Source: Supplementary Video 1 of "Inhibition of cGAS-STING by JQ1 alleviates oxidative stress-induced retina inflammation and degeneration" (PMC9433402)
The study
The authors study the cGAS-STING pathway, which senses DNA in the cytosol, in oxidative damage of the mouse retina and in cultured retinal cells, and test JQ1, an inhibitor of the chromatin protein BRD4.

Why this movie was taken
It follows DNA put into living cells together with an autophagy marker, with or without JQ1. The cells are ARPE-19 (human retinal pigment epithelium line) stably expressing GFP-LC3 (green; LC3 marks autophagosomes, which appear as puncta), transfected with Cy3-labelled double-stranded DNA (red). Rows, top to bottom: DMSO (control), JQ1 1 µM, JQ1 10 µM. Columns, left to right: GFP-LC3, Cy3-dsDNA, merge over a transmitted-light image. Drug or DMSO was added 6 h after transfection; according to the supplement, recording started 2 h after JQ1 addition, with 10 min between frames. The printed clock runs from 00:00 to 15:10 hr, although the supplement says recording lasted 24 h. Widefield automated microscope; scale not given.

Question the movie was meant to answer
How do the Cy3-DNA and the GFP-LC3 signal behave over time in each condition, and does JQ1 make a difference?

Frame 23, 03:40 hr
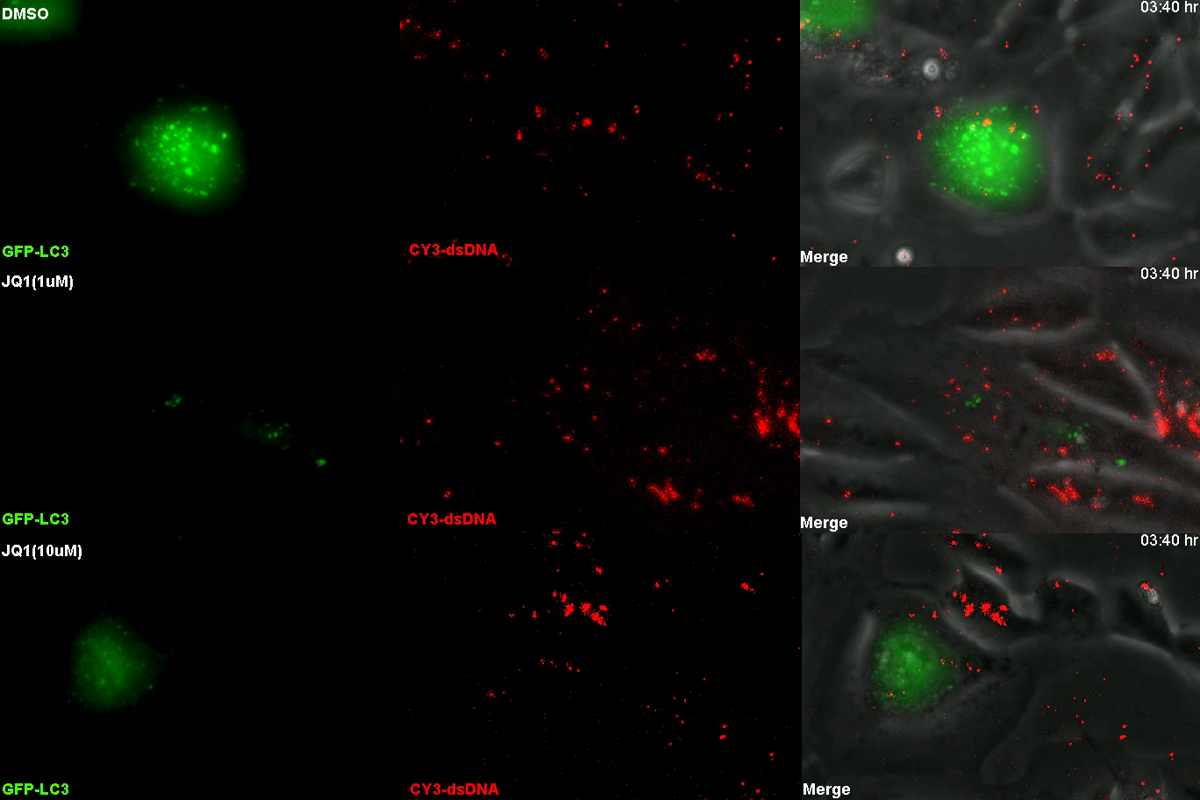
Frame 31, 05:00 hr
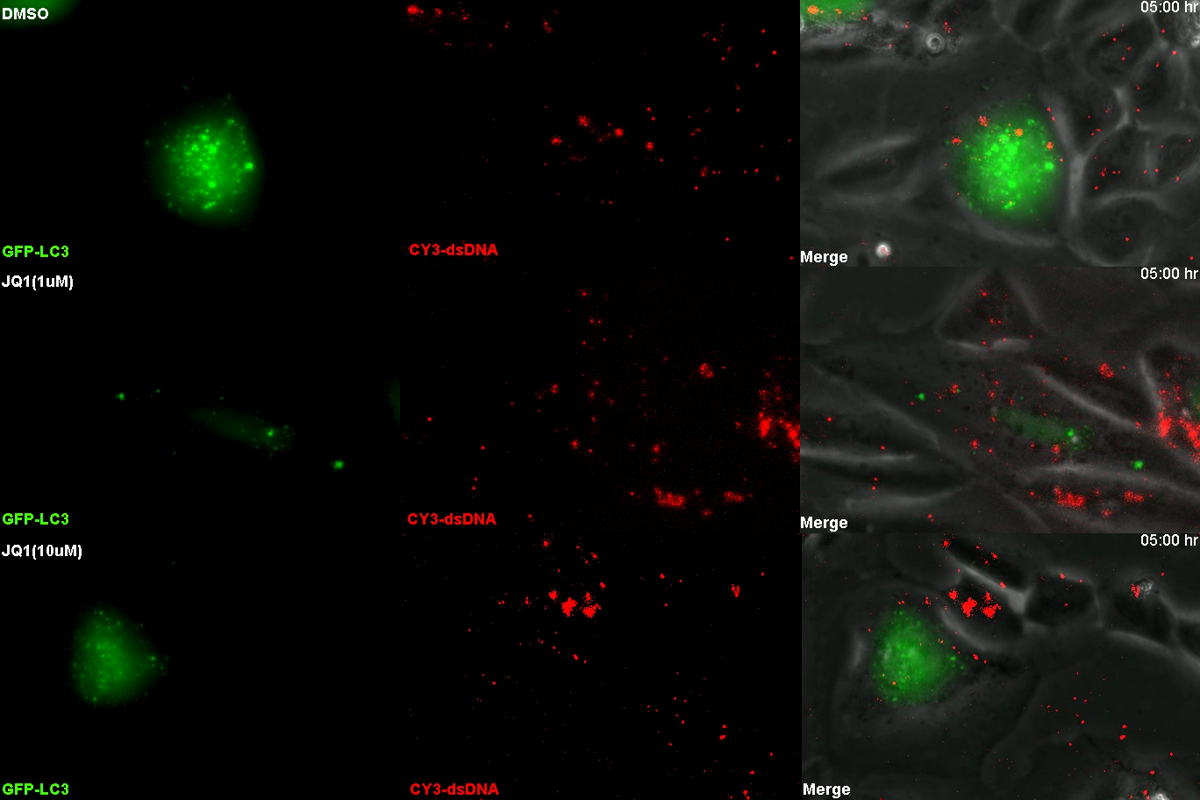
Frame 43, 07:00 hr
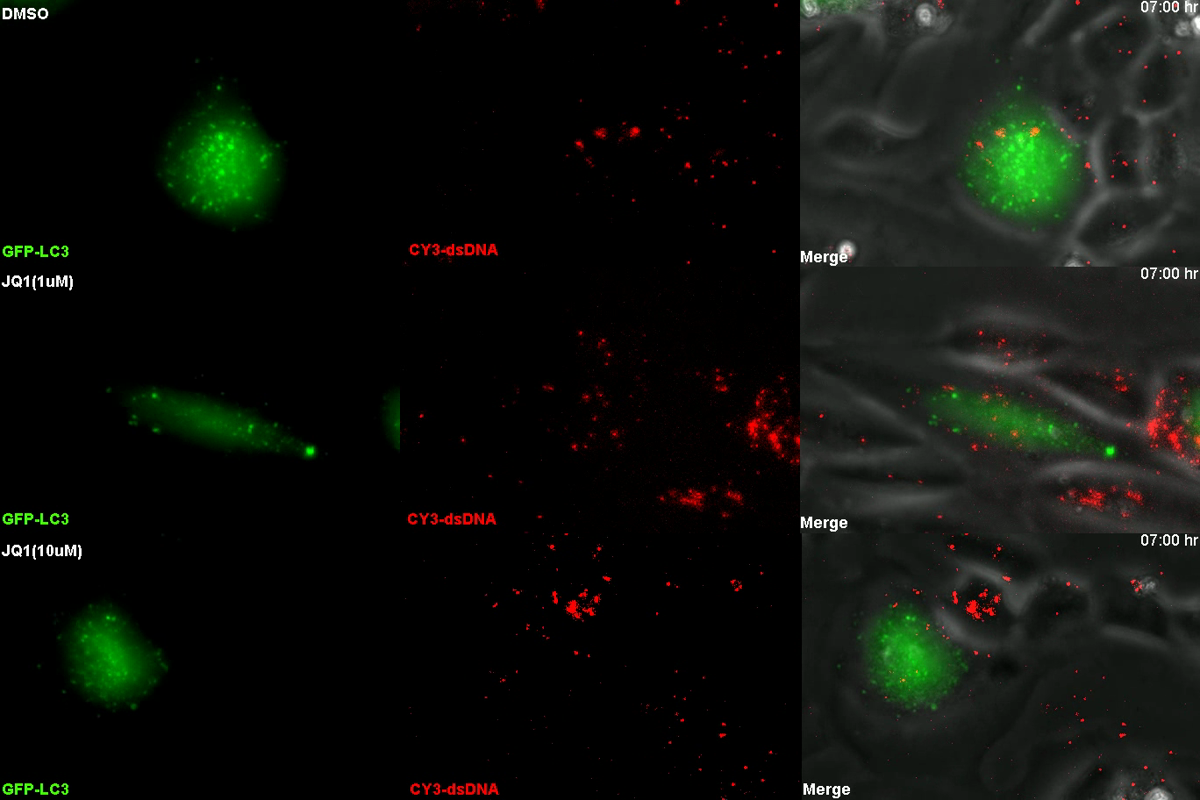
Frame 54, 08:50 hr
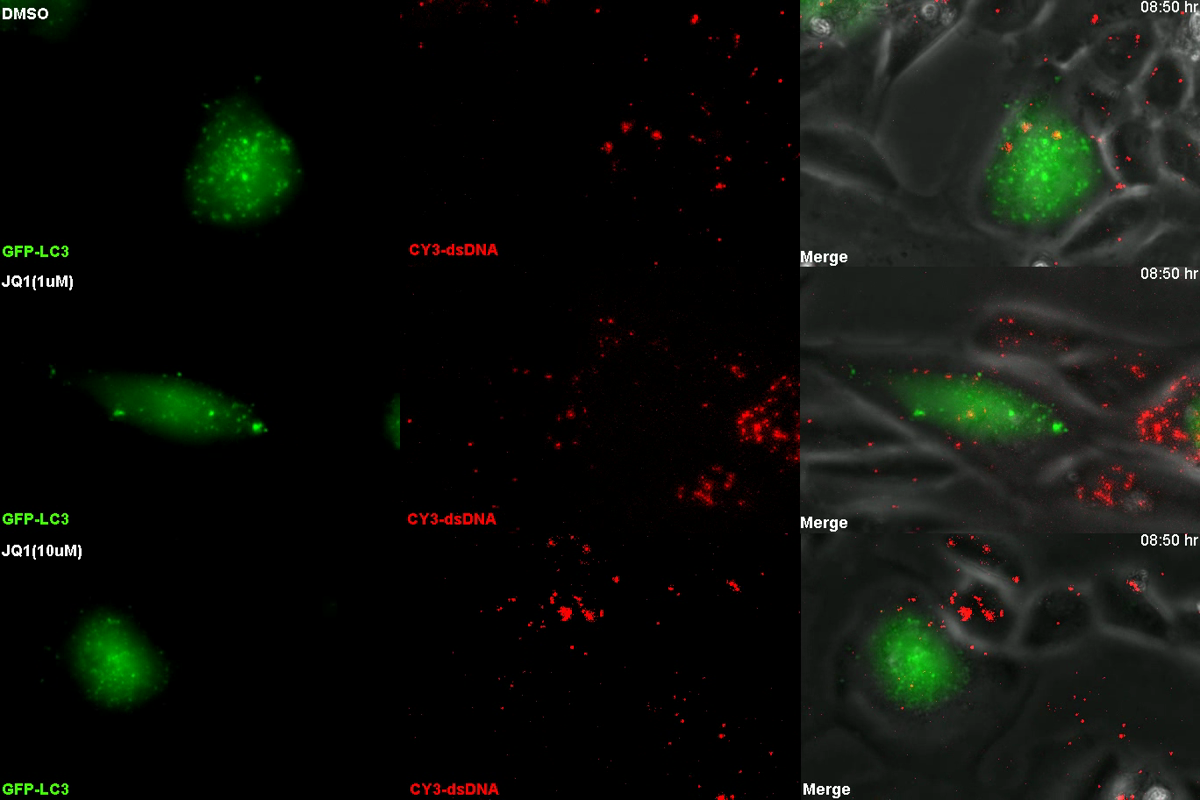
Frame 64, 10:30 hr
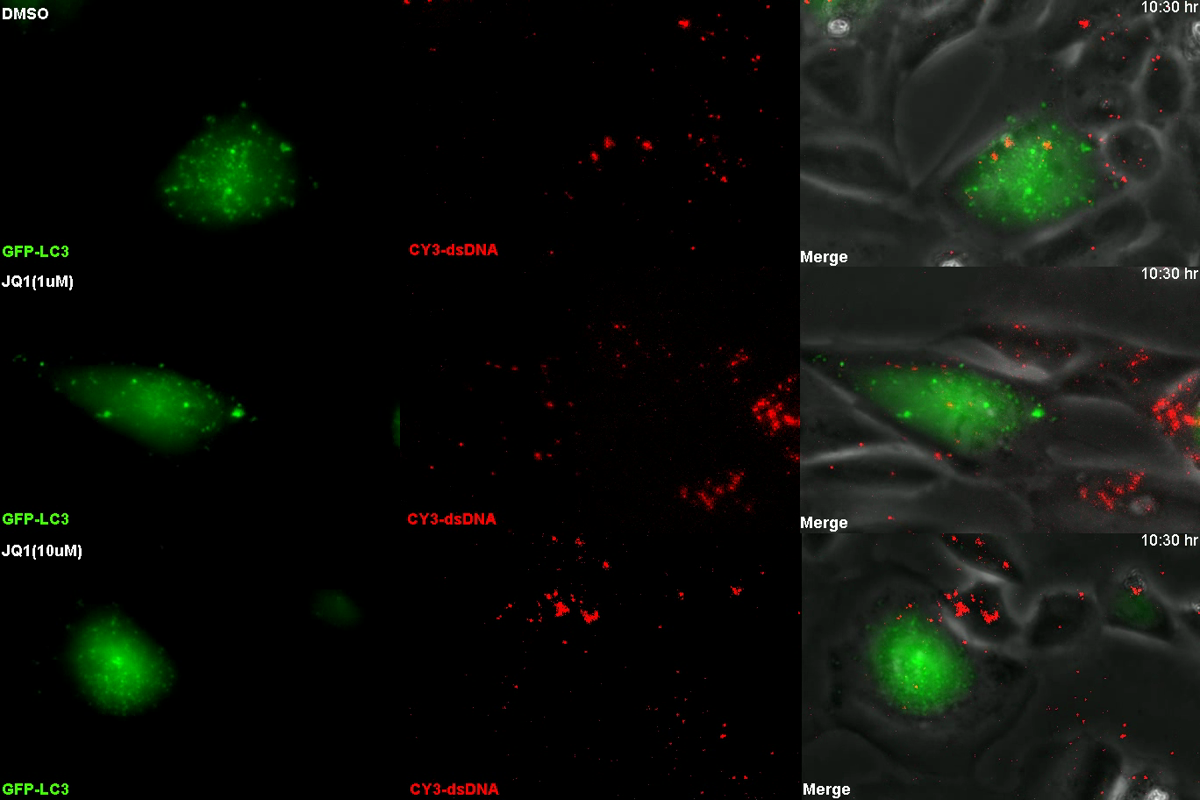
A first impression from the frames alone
Near-dark cells turn on diffuse GFP-LC3 one after another under JQ1, hours apart. Frames: several cells with little or no visible reporter gain a diffuse GFP-LC3 pool at widely different times and then keep brightening, while the main DMSO cell dims. Knowledge: earlier notes cite JQ1 raising expression from a viral vector and latent provirus through P-TEFb; LC3 level also depends on turnover. Inference: staggered onset looks more like cell-by-cell de-repression of a silenced transgene than a uniform change in autophagy. If so, JQ1 changes the reporter itself, and any increase in visible puncta could partly follow from more GFP-LC3. Few cells are shown, and DMSO has no comparable dark cell followed clearly, so the JQ1 link is not established.

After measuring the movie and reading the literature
Dark cells start glowing green under JQ1
About 3 of 12 nearly dark cells in two JQ1-treated fields, and none of about 8 in the control field, began to glow green hours apart and kept brightening, which suggests that more of the fluorescent marker is being made, but the numbers are too small to show that JQ1 causes it.

Three nearly dark cells of about twelve in the two JQ1 fields were followed as they turned green, against none of about eight in DMSO. That difference is not significant (p=0.24), there is one field per condition, and the higher dose gave fewer switches. So the event is real, while its link to JQ1 is untested.

In the 1 µM field the main cell starts with a few green specks and no measurable diffuse GFP. A diffuse pool appears from frame 15 and rises until about frame 89. A neighbour follows at frame 85, and a 10 µM cell at frame 54; all three were visible while dark. Two cells at the 1 µM margin probably switch too. The main 10 µM cell, dim from the start, rises about 43-fold. The main DMSO cell ends at about half its starting signal, perhaps partly by bleaching. The reader thought DMSO offered no dark cells to compare; it has about eight, several holding labelled DNA.

What follows is inference. A sustained rise in diffuse signal and puncta together in the 1 µM main cell fits new reporter protein better than slower removal. As that cell brightens its puncta rise to about 45-50, yet their share of the signal falls to 4%, and the JQ1 main cells never exceed the DMSO cell in puncta number. This movie alone therefore does not show faster puncta formation. The paper's blots of endogenous LC3 are separate evidence and are not challenged.

Why synthesis starts is open. Release of a patchily silenced transgene is reasonable: JQ1 raises GFP from an adenoviral vector (PMC6070498) and latent proviruses. But about nine of twelve dark JQ1 cells stayed dark, and BRD4 inhibition does not raise every exogenous reporter. Spontaneous switching remains possible. So does GFP encoded by the Cy3-DNA, whose template is unnamed: the two late cells are almost free of puncta, although the first cell was punctate from the start and a heavily loaded cell stayed dark.

Fig. 8E stills show the brightening without comment and the plot covers only Cy3. I found no report of JQ1 switching on GFP-LC3, but the principle is known. This is chiefly a caution about the assay. Needed: the amplicon's identity, a no-DNA control, GFP-only and G120A reporters on the same promoter, transgene mRNA, and onset times in many wells.

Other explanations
1. Expression from the transfected DNA itself (about 15%). Seen: new green cells contain or adjoin Cy3-DNA; the 10 µM second cell is almost smooth (0-2 puncta; texture 0.03-0.04 of mean versus 0.12-0.16 in the DMSO main cell) and the neighbour has 0 puncta. Known: the PCR template is unnamed, and linearized GFP-C3 plasmid is used elsewhere in the paper; onsets fall about 10-22 h after transfection. Against: the 1 µM main cell shows puncta before diffuse signal; the heavily loaded 10 µM cell stays dark until it dies; DNA-bearing DMSO cells stay dark; the amplicon may encode nothing. The 10 µM main cell is also rather smooth late (0.05-0.08), so smoothness is not specific. Untested.
2. Slower turnover of GFP-LC3 as sole cause (about 10%). For: LC3 is an autophagy substrate; puncta-only start fits low supply with high use. Against: size of the rise and staggered onset; the paper's blots show higher LC3-II, higher still with chloroquine, and lower p62 under JQ1. Untested in these cells.
3. Spontaneous or DNA-triggered switching of the transgene without JQ1 (about 25%). For: 3 of 12 versus 0 of 8 is compatible with chance; no dose trend. Against: seen in both JQ1 fields only.
4. Cells moving in, focus, contrast or bleed-through (under 5% for the 3 followed cells; higher, about 25%, for the two edge cells). Against: the 3 cells stay in view and the green does not match the red granules.

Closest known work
Nearest opened: PMC6070498 (passages). JQ1 at 100-300 nM increases EGFP-positive cells after Ad-EGFP transduction, with BRD4-CDK9 association. Same: JQ1 makes more cells positive for a vector-borne GFP. Differs: adenovirus, flow cytometry at 24 h, no LC3, no onset times.
PMC5933813 (opened, passages): JQ1 reactivates GFP in pools of latent proviruses with varied integration sites. Same: silent integrated reporter turned on. Differs: HIV LTR/Tat, T cells, end point.
PMC5446411 (opened, passages): BRD4 loss or JQ1 raises autophagy genes, LC3-II and puncta; exogenous GFP-p62 fell. Same: drug and marker. Differs: no switching on of a silent reporter; the GFP-p62 result points the other way for exogenous reporters.
PMC2607019 (abstract only): spontaneous flipping of an HIV-promoter GFP. PMC10535802 (abstract only): JQ1 attenuates feline leukemia virus. PMC6712466 (abstract only): JQ1 induces autophagy, read with mRFP-EGFP-LC3.
Left as new: only the possibility that the same effect acts on a GFP-LC3 autophagy reporter, with staggered onset in live cells; unproven here.

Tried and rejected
Statistical link of switching to JQ1: tested, not reached (p=0.24, or 0.11 with edge cells). Dose trend: none. DMSO lacks dark cells: rejected. Hidden weak cells in DMSO: none at 25x gain, limited by clipping. Edge cell simply moving into view: unlikely, its granule is nearly stationary. Spliced frames, global gain or focus: no duplicates, phase stable. More puncta per cell under JQ1: not seen; maxima about 52-53 in the JQ1 main cells versus 72 in DMSO, and the puncta share of signal falls in JQ1 while rising in DMSO from 0.05 to 0.08. New cells as ordinary punctate GFP-LC3 cells: not supported for the two late ones, which have 0-2 puncta.

